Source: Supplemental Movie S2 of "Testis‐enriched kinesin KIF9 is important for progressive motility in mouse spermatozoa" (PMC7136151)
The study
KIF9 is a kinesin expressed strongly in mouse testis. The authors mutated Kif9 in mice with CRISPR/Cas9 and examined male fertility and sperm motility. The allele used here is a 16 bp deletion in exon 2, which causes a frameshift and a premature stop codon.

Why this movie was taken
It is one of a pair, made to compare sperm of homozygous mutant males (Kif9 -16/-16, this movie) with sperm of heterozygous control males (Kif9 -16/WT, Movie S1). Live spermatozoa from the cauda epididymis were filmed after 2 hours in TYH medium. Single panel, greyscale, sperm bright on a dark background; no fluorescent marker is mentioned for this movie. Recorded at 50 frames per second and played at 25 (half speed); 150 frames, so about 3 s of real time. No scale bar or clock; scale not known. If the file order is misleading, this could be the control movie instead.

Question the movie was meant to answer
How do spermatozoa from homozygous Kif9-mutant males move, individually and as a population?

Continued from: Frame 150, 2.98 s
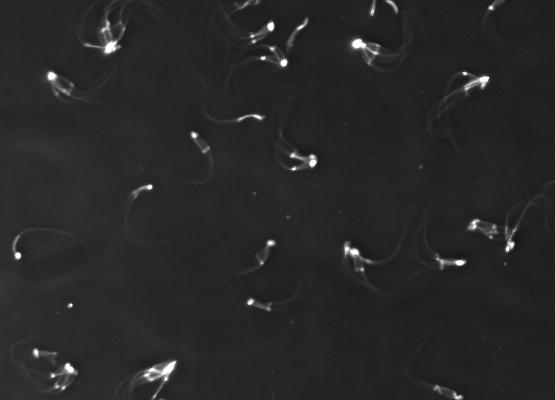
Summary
In each axoneme, dyneins slide the microtubule doublets past one another, and central-pair and spoke control helps turn this sliding into alternating bends. Nearly all sperm in view are active from 0.00 to 2.98 s. In most, midpieces swing to and fro, often across within one exposure, while the tail behind keeps a one-sided arc. These cells and head-joined groups turn toward the inside of that arc, clockwise or counterclockwise in about equal numbers, at roughly 0.6–1.1 circles per second. The joined sperm above the field centre, at least three cells, go round counterclockwise about once per second and finish near their starting point.

A few swimmers differ. The edge-on sperm and the lower sperm of the close central pair bend deeply to both sides about every 0.3 s and swim nearly straight until they leave at about 1 s. Three swimmers change handedness as their tails cross to the other side: the right-hand group (counterclockwise to clockwise, 1.4–1.8 s), a lone sperm at lower left (briefly clockwise, about 1.2–1.5 s) and the free sperm at lower right (clockwise to counterclockwise, 2.5–2.7 s). The arc-holder circles slowly, almost stopping when it holds its C-shape (about 1.56–1.74 and 2.6–2.88 s). Close encounters near the right edge were crossings (1.72–1.96, 2.72–2.96 s).

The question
Largely answered, if file order gives the right genotype. Individually, these sperm beat vigorously and generate thrust, but circle. As a population they are active without forward progress: over 1 s the median net distance is about 0.2 of the path swum. In the companion movie, assigned to heterozygous controls, path length is similar but the ratio is about 0.85. Of tracks lasting at least 1.2 s, 29 of 34 here keep circling one way, against 3 of 26 there. The group above the field centre shows the circling at 0.00, 0.66, 1.44, 2.28 and 2.98 s; fast midpiece swinging with slow turning shows at 2.52–2.60 and 2.96–2.98 s. So KIF9 is probably not needed to start or power the beat, but is needed for normally progressive swimming; reduced progressive motility after KIF9 loss is also reported in mice and men (PMC9846173), which supports the file order. Ordinary hyperactivation is a weaker explanation, since the control sperm had the same incubation. The limits are one field per genotype, a denser control field, and some tracks that share a joined group.

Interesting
1. Circling may mean too little rolling, too much bend asymmetry, or both. Mouse sperm that do not roll circle counterclockwise with the right cheek up and clockwise with the left, and an occasional roll reverses the sense (PMC4354980). Equal handedness with rare reversals fits this well. Confident of the pattern, moderately sure of the link, because hooks and rolls are not resolved here. Test by scoring hook side and head-brightness flashes in both genotypes at higher magnification.

2. Bends that alternate from side to side went with straight paths, and one-sided arcs with circles, within the same dish. KIF9 loss may make the central pair less able to balance the two sides in most axonemes, with some cells escaping. Low confidence: only two clear straight swimmers. The beat rate of the circlers is unresolved at 50 frames per second. Test by filming both genotypes above 200 frames per second, tracing curvature along the tail, and repeating with a CatSper blocker.

3. The right-hand group reversed as its flagella crossed over one by one. Joined sperm may add up their biases, so a group's path reports the majority. Moderately sure. Test by following groups of known size and scoring each tail's curve before and after a reversal.

